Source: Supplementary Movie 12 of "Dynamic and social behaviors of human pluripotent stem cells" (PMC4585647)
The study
The authors use non-invasive time-lapse imaging and cell tracking to measure how human pluripotent stem cells survive, divide, move and interact with neighbours in culture.

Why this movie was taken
To film cells of normal and abnormal karyotype together in one dish. H9 human embryonic stem cells (46, XX; unlabelled) were mixed 5:1 with HUF43c5 induced pluripotent stem cells carrying trisomy 12, labelled with the dye CFSE (green). CFSE is a whole-cell label used to tell the two lines apart. Single panel: a grey transmitted-light image (apparently phase contrast) with the green channel overlaid. Small red marks are also visible; the paper does not say what they are. The seeding density of this co-culture is not stated. Nikon Biostation, 10x objective; scale bar marked 10 µm at lower left. The printed clock runs from 0 h 00 min to 2 h 30 min (rounds 1 to 11 of 190), about 15 min per frame.

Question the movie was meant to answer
How do the labelled and unlabelled cells each move and behave when they share the same culture?

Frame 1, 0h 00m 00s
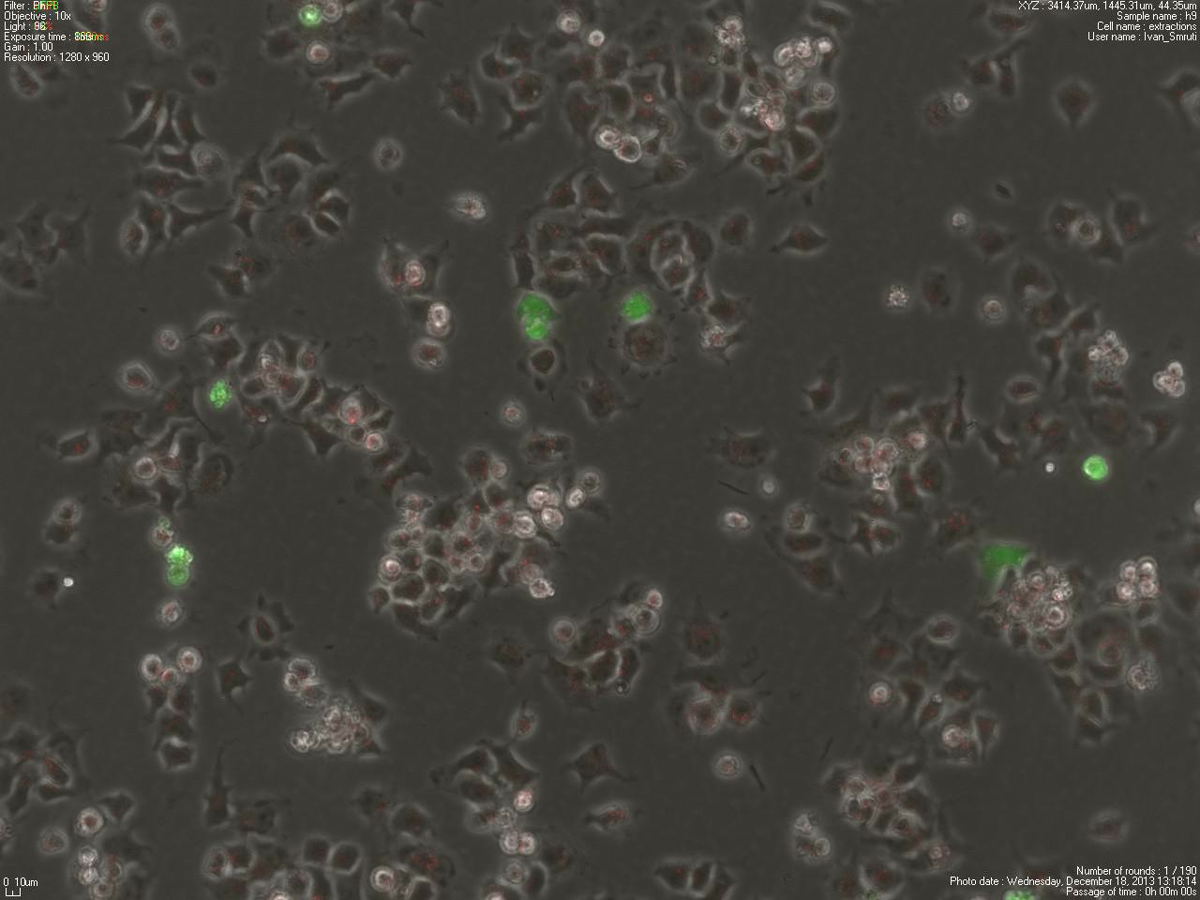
Human pluripotent stem cells are epithelial cells that grip the matrix through integrins and one another through E-cadherin, and normally survive best as cohesive colonies. After dissociation, lone cells are prone to actomyosin-driven blebbing and death, so crawling, meeting neighbours and staying attached all shape which cells found colonies. Trisomy 12 is a recurrent gain in these cultures, and in other work it is linked to faster growth [PMC11126453]. Here CFSE, bound covalently to intracellular proteins, marks the trisomic line so that its movement and contacts can be compared with those of unlabelled H9 cells.

The culture looks partly settled, probably some time after plating. Many H9 cells are flat and angular with short protrusions, and many have joined into loose chains and patches around bare substrate. Others remain round and phase-bright, singly or heaped on the patches; these could be poorly attached, mitotic or dying, which one frame cannot decide. The CFSE cells are similarly mixed: one is spread against a cluster, others touch H9 cells, one is round and isolated, and a few on the left are lumpy, perhaps blebbing. Only about ten are visible among hundreds of cells, well below the 5:1 mix, perhaps through uneven seeding, poor attachment or weak labelling.

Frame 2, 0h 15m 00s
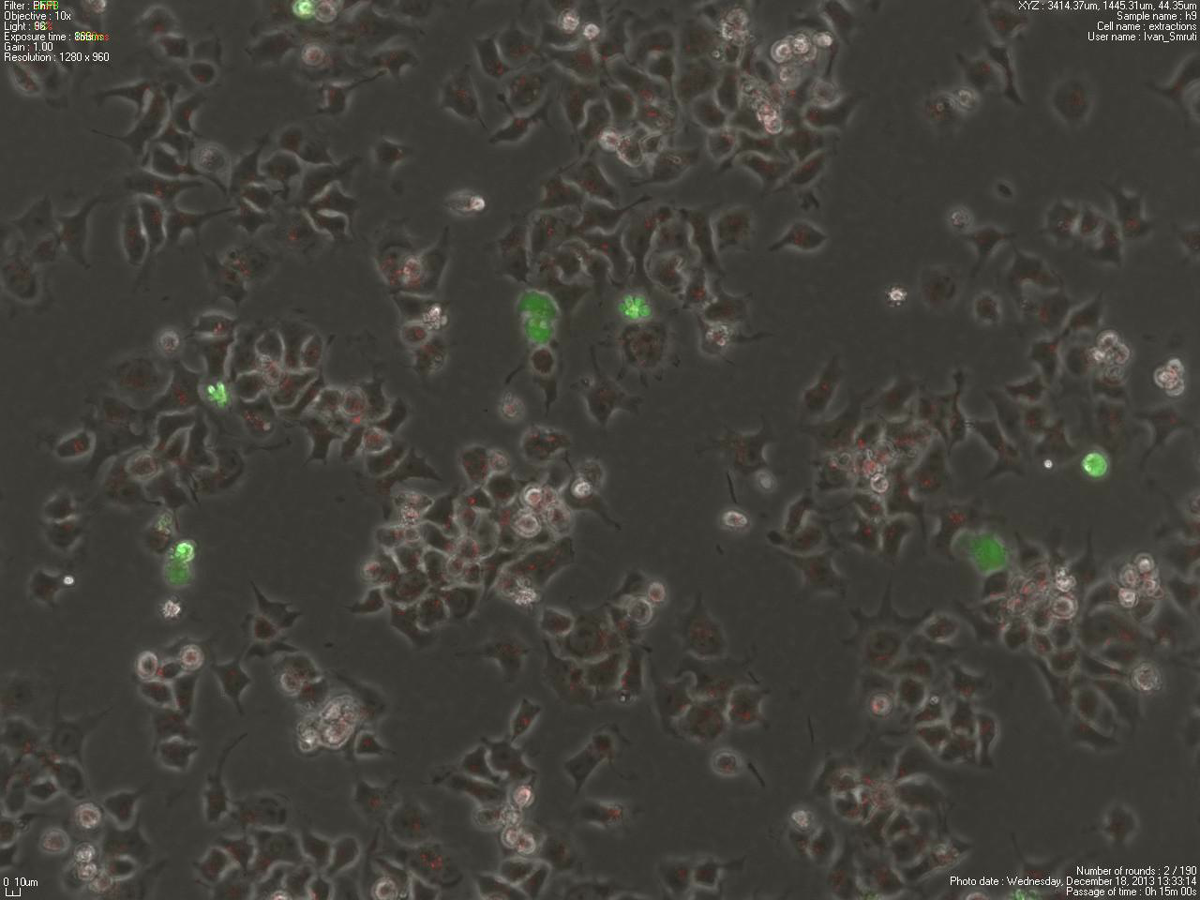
H9 cells are spreading quickly, strengthening their grip on the matrix and on one another. In the central patch, many round, phase-bright cells have flattened into angular ones within 15 minutes, and edge cells now push pointed protrusions over bare substrate. A lone cell beside that patch also extends a longer process. Rac- and Arp2/3-driven actin growth with new integrin adhesions probably powers this. Its appearance across the field suggests shared recovery from plating or handling, though a small focus shift could exaggerate the lost brightness.

Not all cells join in. Several rounded H9 cells have become knobbly, including one below the CFSE pair on the left, consistent with actomyosin-driven blebbing; whether they will die or recover is unclear.

The CFSE cells have barely travelled, and they change shape in opposite directions. One beside the upper cluster turns from smooth to lumpy and the one in the upper-left patch stays lumpy, while the bright cell of the left-hand pair has gathered most of its lobes into a rounder body. The one spread against the right-hand cluster draws in its angular edge, and the isolated one remains round. These few cells cannot show a karyotype effect.

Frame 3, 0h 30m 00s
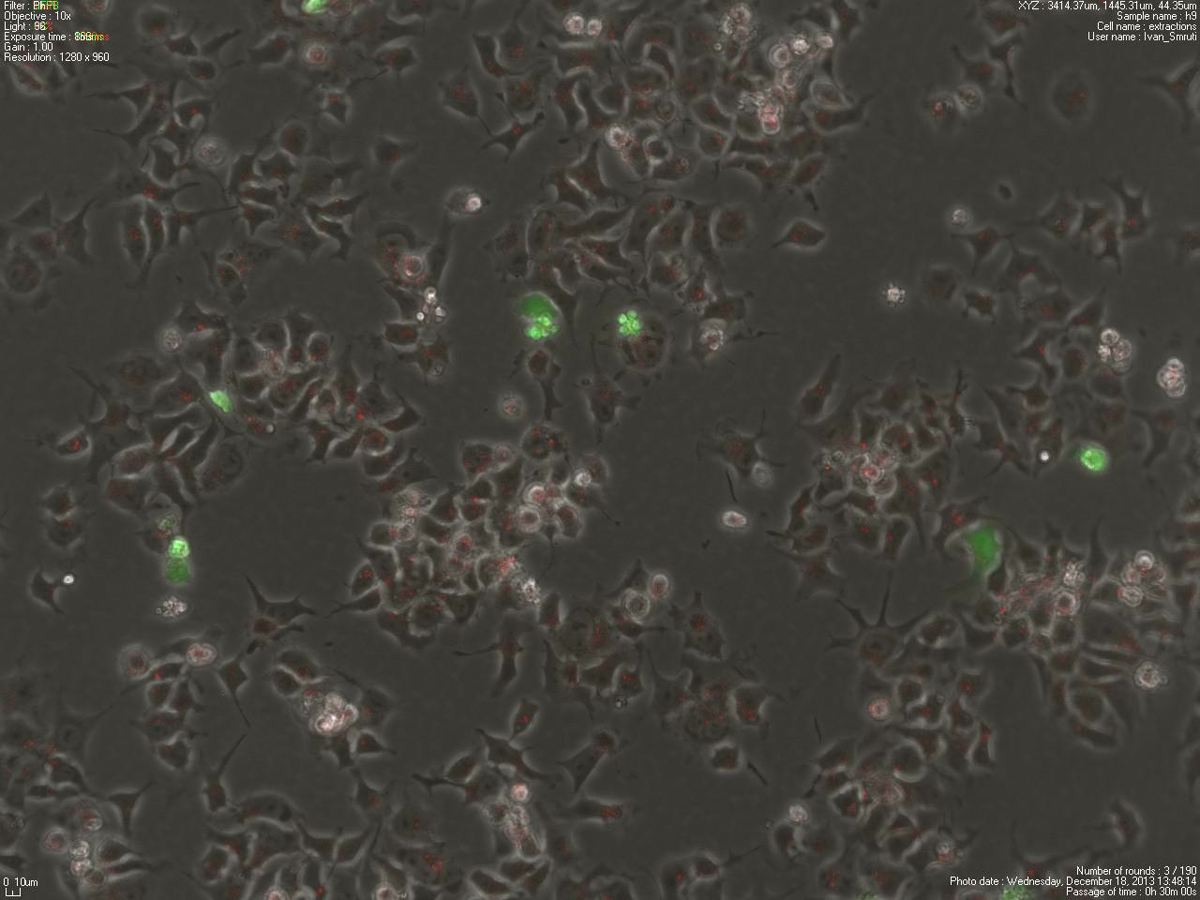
Blebbing proves reversible in at least one trisomic cell. The CFSE cell in the upper-left H9 patch, a cluster of knobs 15 minutes ago, is now smooth and angular between its neighbours. It has probably rebuilt an actin cortex firmly linked to its membrane and regained adhesion, so a lumpy outline alone does not mean death. Others differ: of the labelled pair below the upper cluster, the lower body has broken into many rounded lobes while its partner stays smooth, and the nearby CFSE cell remains lobed as it shifts slightly onto a flat H9 cell. Strong myosin contraction could cause this, as could early apoptosis. The labelled cell beside the right-hand cluster has spread along a curved edge, reversing its earlier withdrawal.

H9 cells keep flattening. Two at the lower left have spread beside a heap that stays bright, and cells at and below the central patch extend long, thin processes. Both lines change shape faster than they travel, so this still shows no clear karyotype difference.

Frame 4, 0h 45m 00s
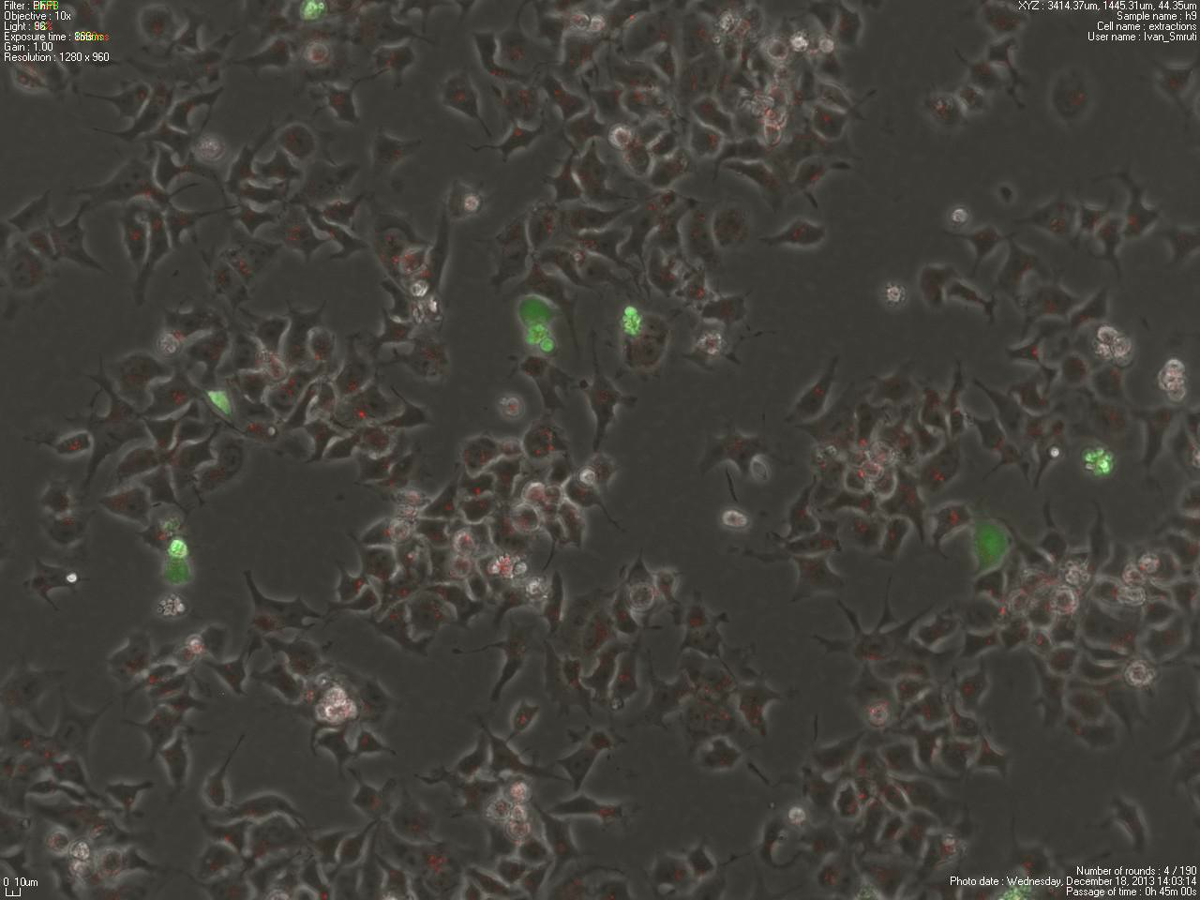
Blebbing now reaches the isolated trisomic cell: the CFSE cell beyond the right-hand cluster, compact and rounded until now, has broken into a rosette of lobes. Contractile pressure is probably pushing membrane off its actin cortex, with no neighbour contacts to help stabilise it, though early apoptosis would look similar. H9 cells do this too, as a bright cell on the central patch has become strongly knobbly, so blebbing is not specific to the trisomic line. Contact alone does not prevent it either: the lobed CFSE cell of the upper pair still touches its smooth partner, and one of its lobes now stands apart. The CFSE cell that recovered in the upper-left patch stays angular, so its reattachment has held for at least 15 minutes.

H9 cells keep exploring and closing gaps. A star-shaped cell left of the central patch has broadened and reaches almost to the patch edge, while its neighbour below has withdrawn most of a long tail, consistent with adhesion release at the rear. The labelled cells still barely travel.

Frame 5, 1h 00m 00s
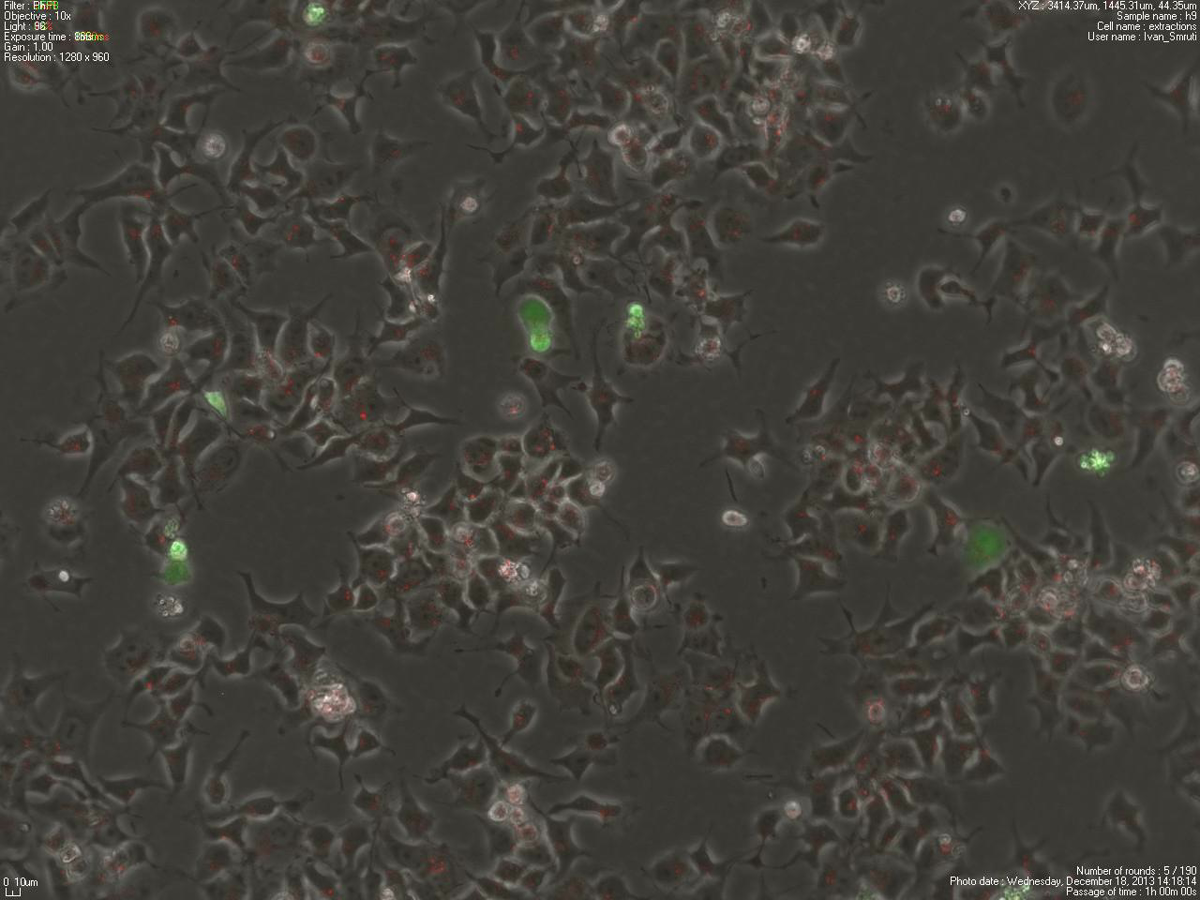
Blebbing also looks reversible in the CFSE pair below the upper cluster: the lower body, split into many lobes 15 minutes ago, is now one compact, rounded mass against its smooth partner. Its cortex has probably re-formed under the bulging membrane and pulled it in, which weakens the apoptosis reading without excluding it, since the cell has not spread. Recovery is not general: the labelled cell nearby has rearranged its lobes, and the isolated one remains a ragged rosette. The CFSE cell beside the right-hand cluster is still spreading: its outline has become rounder but about a tenth larger, and its signal thinner, as expected of a flattening cell.

H9 cells behave as variably. Several rounded cells on the central patch have flattened further into it, and a cell at the edge of the upper-left patch extends a longer process toward the gap between the two patches, probably by actin-driven protrusion. Yet a previously flat cell at the far left has rounded up and turned knobbly. Remodelling still outpaces travel in both lines.

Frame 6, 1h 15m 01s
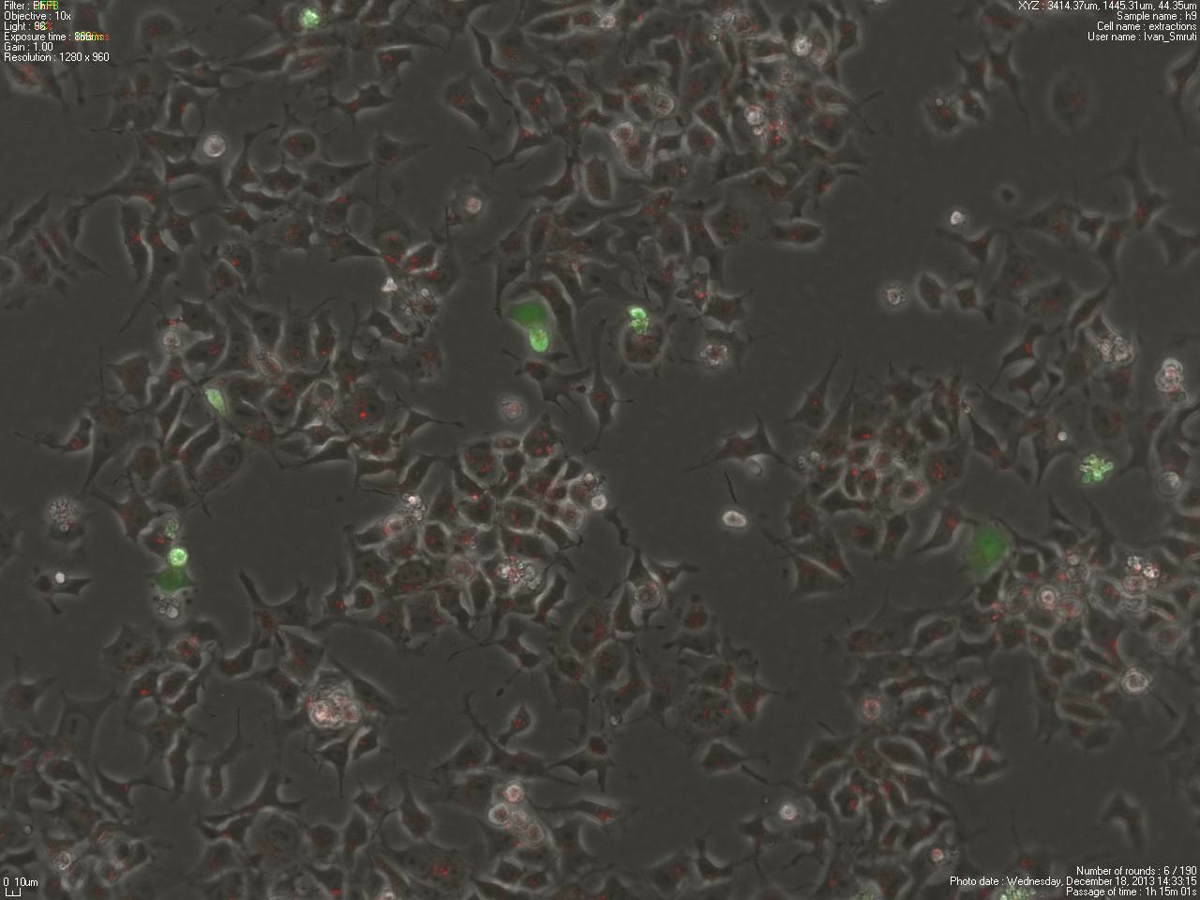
The trisomic line also shows adhesion recovering. The upper cell of the CFSE pair below the upper cluster, rounded 15 minutes ago, has flattened into a wedge with a corner over bare substrate, while its partner stays compact and unspread. The dimmer cell in the left-hand labelled group likewise looks more angular, beside a bright cell that is now smooth and round. New integrin adhesions and actin protrusion probably outweigh cortical contraction in the spreading cells. The isolated CFSE cell, still lobed after 30 minutes, has yet to recover, so apoptosis becomes more plausible but remains unproven.

H9 cells are reaching across gaps. A cell to the right of the central patch has sent a process up to the patch edge, and a star-shaped cell now stretches toward the right-hand patch. Whether these contacts have formed E-cadherin junctions cannot be seen. Meanwhile, a knobbly cluster on the central patch keeps blebbing. Connections still grow more by reaching than by whole-cell travel.

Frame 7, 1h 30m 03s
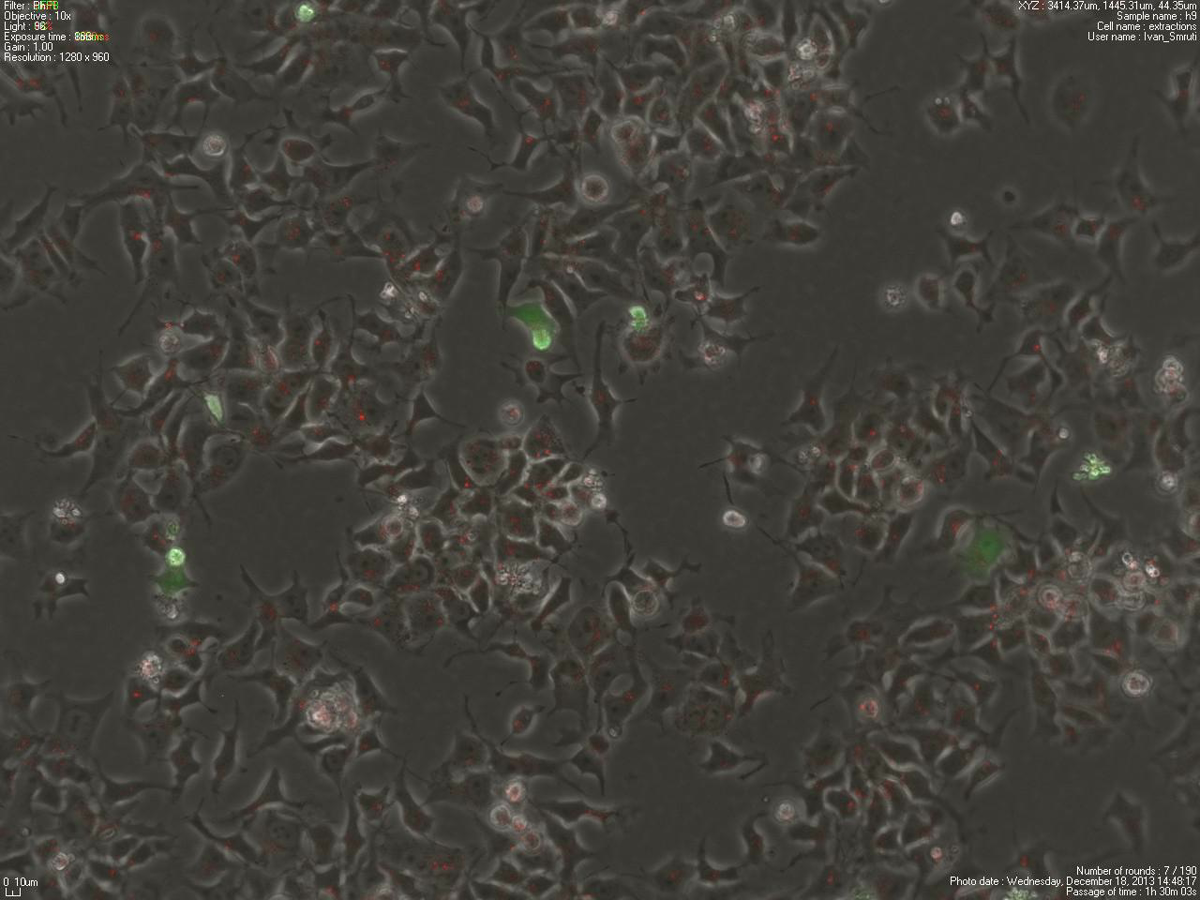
H9 cells are still balancing spreading against contraction, and a cell can shorten without wholly giving up a contact. The star-shaped cell that stretched toward the right-hand patch has pulled its body into a compact, boxy shape, yet a faint thin strand still runs from it to the patch edge. Whether that tether carries an E-cadherin junction or only lingering adhesions cannot be seen. At the lower left of the central patch, a small cell now links the patch to its star-shaped neighbour by a thin process.

Rounding also takes two forms. A flat cell at the lower edge of the upper cluster has become a smooth, bright sphere, which suits mitotic entry, though detachment looks similar and only division would settle it. Below the left-hand labelled group, another flat cell has become knobbly, more like blebbing.

The dim CFSE cell in that group now has sharper corners gripping the substrate, while its bright partner stays round. The labelled wedge in the pair holds its spread shape. The isolated CFSE cell remains broken into lobes after 45 minutes, favouring death over recovery.

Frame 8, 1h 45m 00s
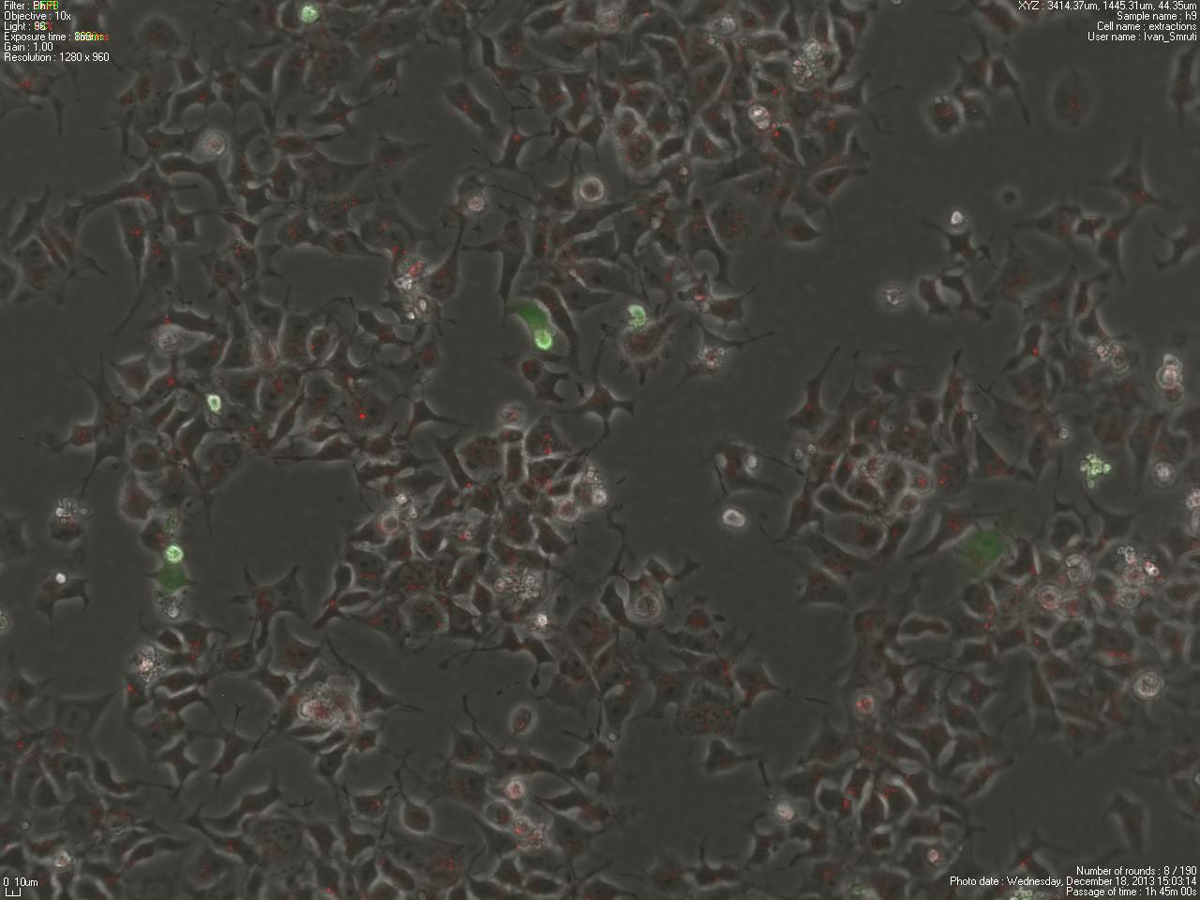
Spreading remains reversible in the trisomic line. The CFSE cell in the upper-left H9 patch, angular at 1h 30m, has shrunk by about a quarter in outline into a compact, bright-rimmed body. Actomyosin contraction has probably outpulled its adhesions, though a dying cell would shrink in the same way. The brighter look comes from light refracted by a thicker cell, because its total CFSE signal fell. In the pair, the wedge has narrowed into a curved strip, and its compact partner looks knobblier. The dim cell in the left-hand group still holds its corners, and the one beside the right-hand cluster keeps broadening. The isolated CFSE cell remains lobed, further favouring death.

H9 cells are also exchanging one reach for another. A spindle-shaped cell between the upper cluster and central patch has pushed out new arms on both sides and become star-shaped, while the boxy cell in the gap is now joined to the right-hand patch by a taut, thin strand. The thin link to the small cell at the lower left of the central patch is no longer evident. The smooth H9 sphere near the upper cluster is still round and undivided, leaving mitosis possible but unproven.

